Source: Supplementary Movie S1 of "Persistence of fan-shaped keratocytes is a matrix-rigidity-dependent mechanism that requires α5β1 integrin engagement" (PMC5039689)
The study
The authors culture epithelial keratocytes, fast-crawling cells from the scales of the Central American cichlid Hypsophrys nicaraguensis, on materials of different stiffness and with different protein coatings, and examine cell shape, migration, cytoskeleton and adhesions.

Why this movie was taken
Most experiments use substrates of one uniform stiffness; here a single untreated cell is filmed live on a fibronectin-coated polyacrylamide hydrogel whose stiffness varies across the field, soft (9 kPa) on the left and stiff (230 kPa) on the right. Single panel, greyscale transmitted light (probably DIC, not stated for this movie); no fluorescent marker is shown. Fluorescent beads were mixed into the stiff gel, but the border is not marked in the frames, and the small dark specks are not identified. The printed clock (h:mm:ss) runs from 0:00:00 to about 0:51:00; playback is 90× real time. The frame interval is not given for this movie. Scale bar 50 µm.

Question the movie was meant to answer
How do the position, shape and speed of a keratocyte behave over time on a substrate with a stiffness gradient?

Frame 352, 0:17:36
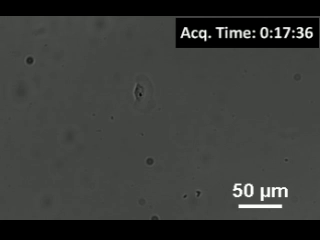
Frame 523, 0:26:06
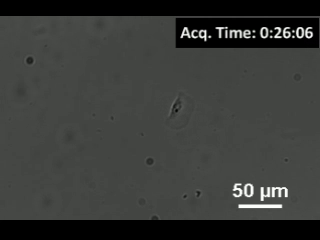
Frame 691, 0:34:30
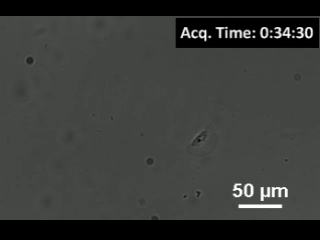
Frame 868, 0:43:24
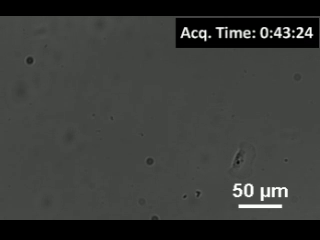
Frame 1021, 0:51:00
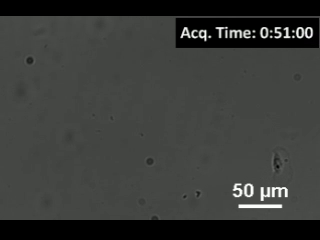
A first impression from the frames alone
Deflection peaks near 60° at about 0:27:36-0:30:36, coincides with a brief slow-down, then decays steadily back to the stiff-side axis. The contact sheets show a smooth rise and fall in heading. The body's slant from the direct soft-to-stiff line rises to about 60-65° between 0:27:36 and 0:30:36. It then falls through roughly 50°, 40°, 30°, 20° and 10° to near zero by 0:51:00 (eye estimates, error perhaps 10°). At the peak the body covers only about 5-6 µm in 90 s, against about 8-9 µm normally, and at 0:30:36 the fan looks nearly triangular with a straight, drawn-out rear. A transient deflection, slow-down and gradual realignment is what a cell meeting an oblique stiffness border and then re-equilibrating could show, so this is a candidate border-response signature. The long monotonic return is not obvious from persistence alone. A spontaneous turn with slow relaxation of left-right polarity fits equally well. A similar mild slow stretch seems to occur at about 0:17:24-0:21:48 without such a sharp turn, so the dip alone is weak evidence.

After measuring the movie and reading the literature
One cell's gentle turn, no visible border
One crawling fish cell veers about 50 degrees off course and slowly comes back while crossing from soft to stiff gel; no sharp border is visible where it turns, and this single crossing cannot show whether stiffness or the cell itself caused the turn.

One keratocyte crawls from the soft to the stiff side of a gel, veers downward and comes back on course. The first reader saw a possible response to a stiffness border. This is one cell and one turn; no untreated uniform-gel movie exists for comparison and no stiffness map was found, so the cause is untested.

The swerve is real; several details are not. With stable reference beads, gait-averaged heading drifts from 0° after about 10 min, climbs steeply from 23° to 52° between 23 and 30 min, and falls under 10° by 49 min. The body does not slant 60-65° at 27-31 min: it is at 25-35° then and peaks near 43° at 33.5 min, following the direction of travel by about 2.8 min. Beneath this runs a left-right gait of 2.5-min period, which misleads anyone sampling every 90 s; with light smoothing the return is not monotonic. The slow-down at 29.75 min is the deepest of the record, about 28% below the mean, with shallower dips near 10 and 18.5 min. The triangular fan lasts about 1.5 min and recurs mildly at 33.5 min.

The border reading is not supported. The paper's bead image covers the movie field, its outlines fall on my track, and it brightens gradually with no edge at the turn. The gel was made by mixing two drops. By eye, cells on the paper's uniform gels loop and bend more sharply. I therefore favour a spontaneous turn on a stepping gait, about 65%. Against this: the steepest turning, slow-down and body slant cluster at 23-30 min; the return is unusual in a crude random-walk test (P about 0.01); and a curvature comparison with the paper changes sign with smoothing. Weak steering toward the stiff side, or a response to a steep part of the gradient, is not excluded.

Turning of isolated keratocytes, and travel direction changing before a slower internal axis, are reported (PMC6396918), as are 100-400 s shape oscillations (PMC3086868).

A more consequential point emerged. The paper plots this crossing with velocity climbing about fourfold, 0.03 to 0.13 µm/s. In the movie the cell covers 104, 97 and 100 µm in successive thirds, with zero slope (p = 0.99). Scale-bar error cannot remove a trend; a different velocity definition or recording might. The S1d time axis and scale bar also differ from the movie. This is a discrepancy, not an explanation.

To settle the turn: many crossings with a measured stiffness map and uniform-gel controls, comparing heading return rates.

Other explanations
1. Restoring durotaxis toward the stiff side (about 17%). For: return from 52° to about 5°; P = 0.01 in the crude null. Against: one cell, the departure itself goes off-axis, and gradient direction is unmeasured.
2. Response to an oblique border or steep part of the gradient (about 12%). For: steep turning, slow-down and slant cluster at 23-30 min. Against: no edge in the bead image there, earlier heading drift, other speed dips without turns. Beads are only a proxy for stiffness.
3. Local adhesive or gel heterogeneity (about 5%). For: dented triangular fan at 30 min. Against: no visible object; a milder version recurs at 33.5 min.
4. Imaging or drift artefact (<1%): beads stable. The reader's slant values and 90-s distances are partly eye error and sampling of a 2.5-min gait.

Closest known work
PMC5039689 (source, opened): nearest. Same cell and path; uniform-gel trajectories that bend and loop. Heading on the gradient is not analysed.
PMC6396918 (opened): keratocytes on 1-7 kPa gelatin; travel direction turns before the principal traction dipole, and isolated cells also turn, between long straight segments. Same: turning of keratocytes, heading leading a slower axis. Differs: traction dipole not body slant; turns provoked by neighbours.
PMC3669322 (opened): keratocyte-like phase-field model with substrate steps; discusses bipedal motion. Differs: simulation of sharp steps.
PMC3086868 (opened): keratocyte shape oscillations of 100-400 s at high adhesion; cites oscillatory trailing-edge retraction. Same: my 150-s period lies in that range. Differs: adhesion varied, not stiffness.
PMC2849068 (Barnhart 2010, bipedal locomotion): could not be opened, known only through citation. PMC10654570 (durotaxis review): search hit only.
Left as new: only the measured time course of one cell's turn and return on a graded gel.

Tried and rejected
First tracker gave a noisy body angle and one position jump at ~25 min; replaced by a fixed-window centroid and iterated elliptical moments. First tracking of s5.mov locked onto the frame edge and was discarded, then repeated with a mask. Speeds in the first and last ~2 min of the 2-min smoothing are edge effects. The migration-curvature comparison was dropped as evidence because it flips with smoothing. Searching for cell refraction at stiffness interfaces returned almost only optics papers; two searches for bipedal cell locomotion missed the known paper. Bead intensity was judged by eye because figure pixels were not available to scripts.

